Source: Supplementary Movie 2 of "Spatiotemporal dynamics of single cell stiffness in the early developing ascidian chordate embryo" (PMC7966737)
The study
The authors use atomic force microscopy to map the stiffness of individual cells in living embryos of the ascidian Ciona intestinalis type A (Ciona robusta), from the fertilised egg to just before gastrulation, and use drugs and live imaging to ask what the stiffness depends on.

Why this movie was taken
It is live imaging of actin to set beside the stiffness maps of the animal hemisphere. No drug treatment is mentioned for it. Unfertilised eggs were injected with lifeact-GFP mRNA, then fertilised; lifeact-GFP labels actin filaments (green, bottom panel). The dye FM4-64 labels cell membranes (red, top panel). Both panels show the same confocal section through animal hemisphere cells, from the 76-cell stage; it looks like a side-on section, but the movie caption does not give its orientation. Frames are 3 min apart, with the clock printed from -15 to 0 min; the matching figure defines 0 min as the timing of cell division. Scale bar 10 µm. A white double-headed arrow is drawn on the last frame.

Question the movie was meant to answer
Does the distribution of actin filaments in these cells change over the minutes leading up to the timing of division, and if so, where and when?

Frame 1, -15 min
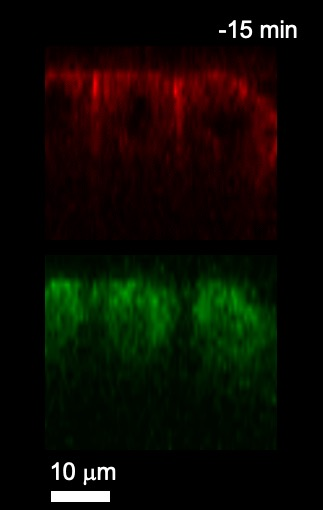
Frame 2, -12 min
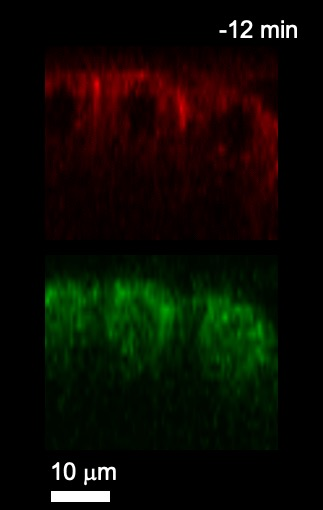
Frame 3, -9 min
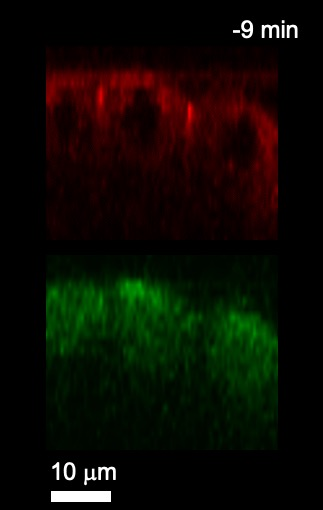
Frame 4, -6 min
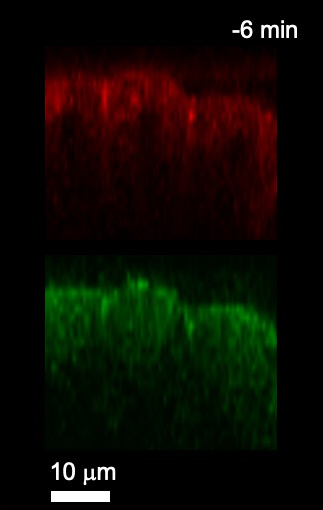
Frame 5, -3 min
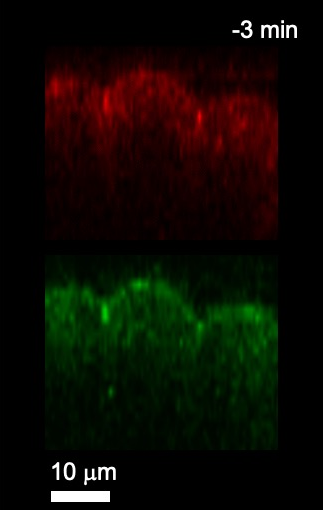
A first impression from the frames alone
Apical actin contrast arises mainly because the subapical lifeact-GFP signal falls. Seen: the middle cell's rim at -3 to 0 min is no brighter than at -15 min, while the signal a few micrometres beneath falls by about 40% by -3 min; the two neighbours' rims do brighten at -6 min. Inference: an existing cortex may be unmasked, cytoplasmic filaments may disassemble on mitotic entry, or unbound probe may be diluted, bleached or recruited to surfaces. These imply different mechanics: only new cortical filaments would directly support apical stiffening by actin gain. If the rim is constant, stiffening would have to come more from myosin tension, curvature or pressure.

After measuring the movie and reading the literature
Actin rim stands out as cell interior dims
As three neighbouring sea-squirt embryo cells approach division, the actin marker just under their outer surface fades while the rim stays about as bright, which the paper largely reports already, and in two of the three cells the rim stays too bright to be explained by fading alone.

What cannot be tested comes first. No inert fluorescent protein, phalloidin stain or measured blur is available, and there is one embryo with three cells. Whether the dimming is lost filaments or moved probe stays open.

At -15 min the actin marker fills a broad domain inside each outer cell, with dimmer lateral borders. By -3 min the cells have domed and a thin rim runs along the outer surface. The first reader's observation holds: signal 3-5 µm down falls in 3 of 3 cells (middle 78 to 45, left 70 to 47, right 70 to 43), while the middle rim goes 81, 69, 83 at -15, -3 and 0. The neighbours' brightening at -6 is mostly recovery from a dip at -9.

The fall is not plainly a loss. In the one cell where it can be measured, the signal becomes more even across the width (CV 0.27 to 0.10), the section as a whole loses 12% by -3, and the cell's integral shows no net loss. This starts by -9 min, before FM4-64 fills the dark hole, so nuclear breakdown alone is a poor trigger.

Does a flat rim mean an unchanged cortex? Not here. Because the side view is rebuilt from 2 µm steps, blurred cytoplasm contributes to the rim and should have pulled it down. A simulated constant cortex predicts falls of 26-34 in the middle cell, 19-29 in the right and 14-20 in the left; observed changes are -7, +1 and -8. The middle and right cells exceed the null; the left is compatible with no gain. The test assumes cytoplasm near the surface dims like cytoplasm at 3-5 µm, which was not measured. The reader's pure unmasking is thus disfavoured in 2 of 3 cells, not excluded.

The other movie gives mixed support: interior green dips before both divisions, but is low at division itself in only 1 of 2.

The paper has the main component. Fig. 4f plots the lower cytoplasmic ratio at division, Fig. 4c its opposition to the cortical ratio, Fig. 4d marks both in this movie. A reviewer had already proposed a constant cortex under pressure. The nearest other work opened, zebrafish embryos with a nuclear probe pool dispersing at mitosis, shares the dispersal but not the clear nuclear enrichment.

What remains is a caution on Fig. 4d: the visible contrast comes largely from the interior, and the cortical gain, where present, is modest. Causes and mechanics are untested.

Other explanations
1. Constant cortex, unmasked (reader's lead idea). For: raw rim flat; left cell compatible. Against: 2 of 3 cells keep a rim brighter than this predicts. About 20%.

2. New cortical actin as the main cause (paper's wording). For: Fig. 4e; 2 of 3 cells above the null. Against: 0 of 3 cells have a sustained rise in raw rim brightness from -15 to 0 (right 67 to 63, left 87 to 75, middle 81 to 83); left shows no gain. About 15% as the main cause; overlaps the best explanation.

3. Cytoplasmic filament disassembly. Not tested: no filaments resolved; lifeact also binds free actin. Section loss 12%, middle-cell integral no net loss, so global loss is not shown.

4. Redistribution of unbound probe with organelles or nucleus. For: lateral evening; green-red correlation -0.42/-0.24/-0.25 before and 0.09/0.16/0.34 after hole filling. Against: green in the hole is below its ring at -15 and -12 and above it at -9 (60 v 80, 53 v 67, 58 v 46), and the fall begins before the hole fills, so release at nuclear envelope breakdown alone does not fit. About 45% as a contributor to the interior fall.

5. Bleaching. Cannot be measured separately in this movie. Against: outer bins of the middle cell do not fall together with the core, one rising 27 to 47 and the other 44 to 38; Movie 1 green ends higher than it began. About 10%.

6. Section moving through cells that dome and shift sideways. Possible in part; a same-direction fall in 3 of 3 cells argues against it as sole cause. About 15%.

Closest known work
Nearest: PMC7966737 (source, opened). Same cells and movie; reports cytoplasmic fall and cortical rise. Left as new: only the depth-resolved comparison, with 2 of 3 cells above a constant-cortex prediction in one embryo.

PMC10214854 (opened, passages): zebrafish early embryos, lifeact and utrophin probes accumulate in nuclei before mitosis and disperse after breakdown; lifeact binds free and filamentous actin. Same: a central probe pool dispersing at division. Differs: clear nuclear enrichment there, not consistently here.

PMC6545563 (opened, passages): HeLa cytoplasmic actin and a centrosomal burst at anaphase; non-centrosomal cytoplasmic actin unchanged metaphase to anaphase. Later phase.

PMC7423972 (opened, passages): review of mitotic rounding; cortical stiffness does not separate tension from viscoelasticity and depends on thickness.

PMC13640693 (opened, passages): frog extract; cytoplasmic actin network reorganises with the cycle; diffuse lifeact signal when filaments are removed.

PMC4359025, PMC3763371 (abstracts only): Ect2/Pbl-driven cortical assembly at mitotic entry.

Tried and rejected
Rim-plus-step fit: suggested cortex appearing from -6, but an added rim of 35 was often not recovered in early frames, so it is not used. Simple nuclear release: hole not consistently brighter in green, and the fall starts before the hole fills. Spreading caused by nuclear envelope breakdown, which my first draft favoured: weakened, since CV already drops by -9. Movie 1 frames at 18 and 60 min: membrane mask captured the white arrow, excluded. Fig. 4c absolute ratios were not reproduced from Movie 1.

